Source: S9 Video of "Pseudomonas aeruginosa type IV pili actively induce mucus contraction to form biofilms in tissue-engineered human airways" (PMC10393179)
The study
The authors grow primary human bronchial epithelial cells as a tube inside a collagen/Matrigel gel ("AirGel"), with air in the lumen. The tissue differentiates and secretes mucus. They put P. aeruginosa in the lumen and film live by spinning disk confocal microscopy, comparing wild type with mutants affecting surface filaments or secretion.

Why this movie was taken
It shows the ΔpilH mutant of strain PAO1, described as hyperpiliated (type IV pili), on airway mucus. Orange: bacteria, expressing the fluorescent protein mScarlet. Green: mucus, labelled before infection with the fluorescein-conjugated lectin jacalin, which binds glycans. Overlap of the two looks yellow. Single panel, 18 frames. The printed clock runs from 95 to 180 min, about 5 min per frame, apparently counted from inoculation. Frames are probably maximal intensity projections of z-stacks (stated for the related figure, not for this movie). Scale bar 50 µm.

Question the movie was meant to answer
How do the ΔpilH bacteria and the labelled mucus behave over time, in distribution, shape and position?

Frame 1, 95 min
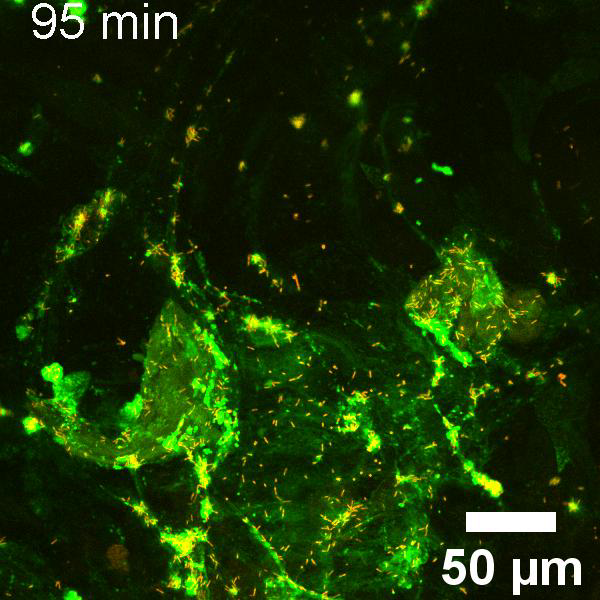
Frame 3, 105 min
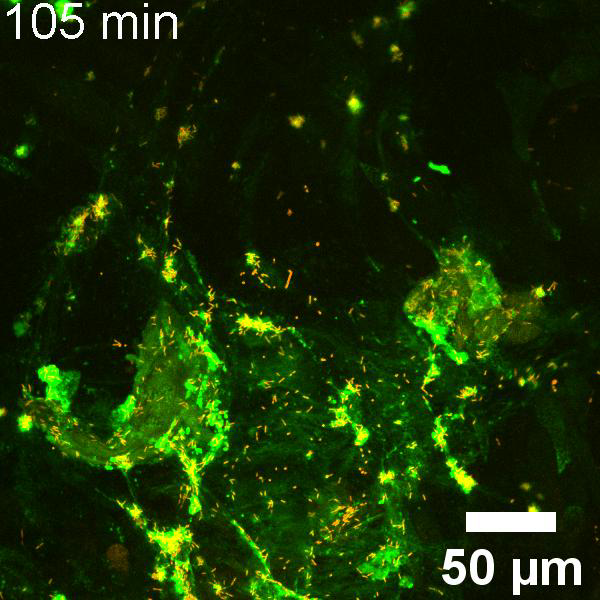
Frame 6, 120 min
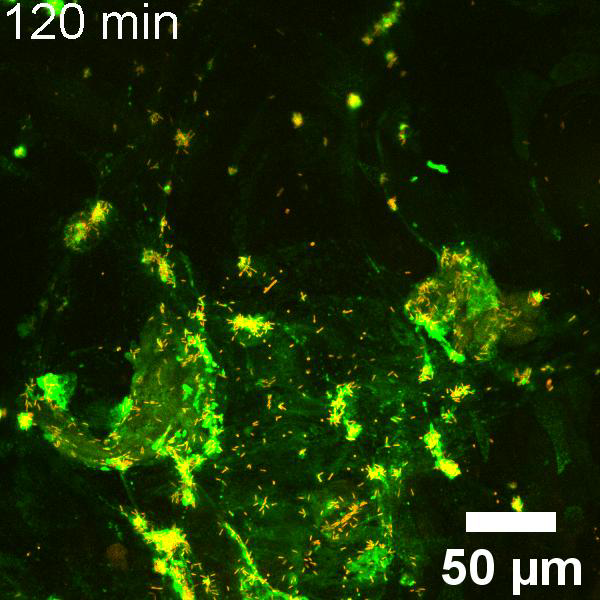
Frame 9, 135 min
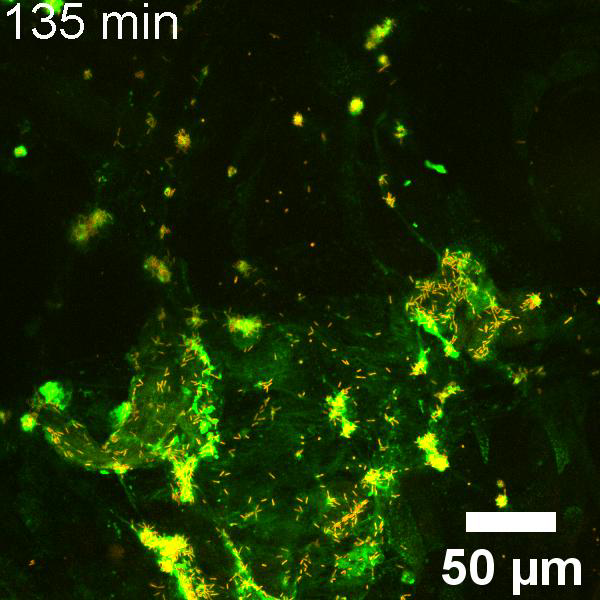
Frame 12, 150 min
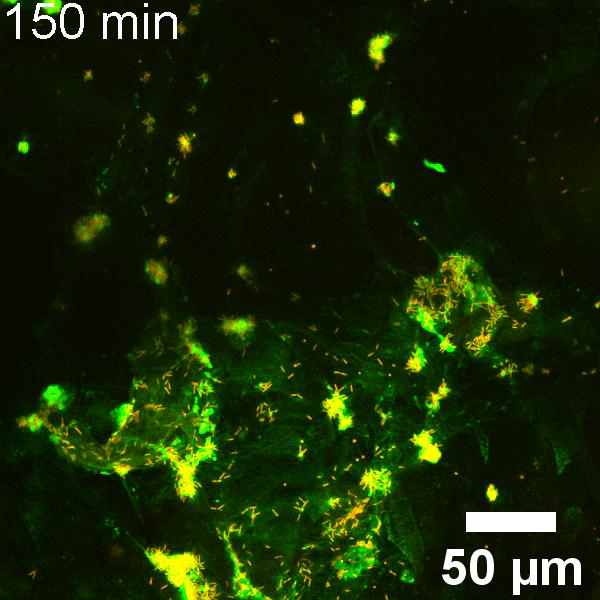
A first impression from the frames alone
Clump travels about 60 µm across a gap with no visible mucus tether. The satellite moves persistently toward the compacting chain and sheet, fast in the first 10 min and then steadily to the end, and keeps its identity. No continuous jacalin strand spans the gap in most frames. Pili reach only micrometres, so rods in the chain could not pull it directly. Inference: a jacalin-poor network carries tension over tens of micrometres, for example mucin secreted after labelling, another glycoform, extracellular DNA or Psl. Mechanical coupling would then extend beyond the labelled mucus. Residual flow could explain the early fast phase, less easily the later approach while epithelial outlines stay still.

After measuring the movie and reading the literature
Clump follows mucus chain on a faint strand
In one movie, a small clump of bacteria that seemed to cross an empty gap is linked, over most of that gap, by a faint strand of the same labelled mucus to the shrinking chain ahead of it, and mostly moves along with that chain rather than closing on it.

In this movie a hyperpiliated P. aeruginosa mutant colonises airway mucus, and one small clump at lower right moves toward the main mucus sheet. The first reader saw it cross an apparently empty gap and inferred an invisible load-bearing network. Whether anything pulls on it cannot be tested here: there is no cut, tracer, stain for other polymers or depth data.

The journey is real. The clump moves about 63 µm net: 18 µm in the first five minutes, later about 0.56 µm/min. It is not stage drift, because attached rods and nearby cells hardly move. The fast start is shared across the field and looks like a mobile layer settling; its cause is not shown.

Two parts of the description fail. First, the clump hardly crosses the gap. The end of the compacting chain retreats about 51 µm in nearly the same direction, and separation falls only from 41 to 30 µm. Second, most of the gap is not empty. At high gain a thin green line leaves the chain tip. With bacteria masked, it beats every parallel line in 16 of 16 frames from 3 to 18 over the chain-side 70%. Frames 1 and 2 fail. Near the clump it passes in only 7 of 16 frames. Pooled, it reaches 80% of the way; the next tenth is at noise, although in frames 11-18 it can be followed to 90%. It is probably not a fixed tissue feature: its early place is empty in 4 of 4 late frames.

A weakly labelled mucus strand is therefore the simplest link. DNA, Psl or late mucin cannot be excluded, especially in the last stretch, but are not needed. What drives the movement is less certain. Pilus contraction fits the compacting chain and slow late closing. Yet in the pilus-less mutant, two well-tracked features move at 0.69 and 1.26 µm/min over still cells, so shared movement does not prove pulling.

The source paper already proposes this. Clusters move along mucus fibres, cluster and mucus converge at about 0.5 µm/min, and Fig 7 draws two aggregates joined by a contracting mucus bridge. Fig 6c seems to show this same chain end, without the satellite. Strings of clumps appear by eye in two of four other movies. Pig-trachea work found threads so thin that beads moving in rows revealed them. What remains is a caution from one event: a dark gap at normal display does not mean no mucus.

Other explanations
1. Whole-layer drift or cilia-driven flow carrying chain, strand and satellite together: about 0.35 as main driver overall, likely for the first 10-15 min. For: field-wide shift in frames 1-4; in ΔpilA two well-matched features move 0.69 and 1.26 µm/min over still cells. Against as sole cause: the chain compacts and the gap shortens from about 37 to 30 µm late on. No tracer test possible.
2. Jacalin-negative link (late mucin, eDNA, Psl) carrying the load, at least in the last stretch: about 0.1. For: pooled signal at noise at 80-90%. Against: a labelled strand covers the rest, and in frames 11-18 the full 10-90%. No stain, so not excluded.
3. Satellite crawling by twitching: about 0.03. Against: small clumps and single rods jump together.
4. Stage drift or splice: under 0.02.
5. Strand is a fixed epithelial ridge: about 0.05. Clump and tip travel nearly along the joining axis, so position alone separates poorly; 0 of 4 late clear frames keep the line.

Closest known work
Nearest: PMC10393179 (source; opened). Same: clusters joined by mucus that contracts (Fig 7), cluster and mucus moving together at about 0.5 µm/min in wild type against about 0.56 here. Left as new: only that in one event the bridge is faint enough to be missed at normal display and lies on a 30-40 µm gap.
PMC8620232 (opened, passages): goblet-cell mucus threads, about 0.5 µm thick, 'barely visible' at low magnification and deduced from beads moving in rows; pig trachea, no bacteria.
PMC9060506 (opened, passages): elastic strands pull microdisks back in CF pigs, centimetre scale.
PMC10661087 (opened, passages): model of bundled strands pinned by goblet-cell threads; no bacteria.

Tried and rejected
A max-of-rows on-axis score was biased upward and replaced by parallel-offset nulls and bacteria masking. A single-geometry 'static' stack also gave a peak, because clump and tip travel along the axis; replaced by the fixed-position test. Automatic linking kept 14 tracks, one at x>380, so no displacement map is claimed. The 'beyond satellite' control, expected empty, exceeded all nulls in 4 of 16 frames (8, 9, 10, 17), likely clump glow or compression, so single-frame ridges near the clump are not trusted. The S7 'chain low' patch matched poorly. In my first draft I miscounted the satellite-side passes as 8; the table gives 7 of 16.

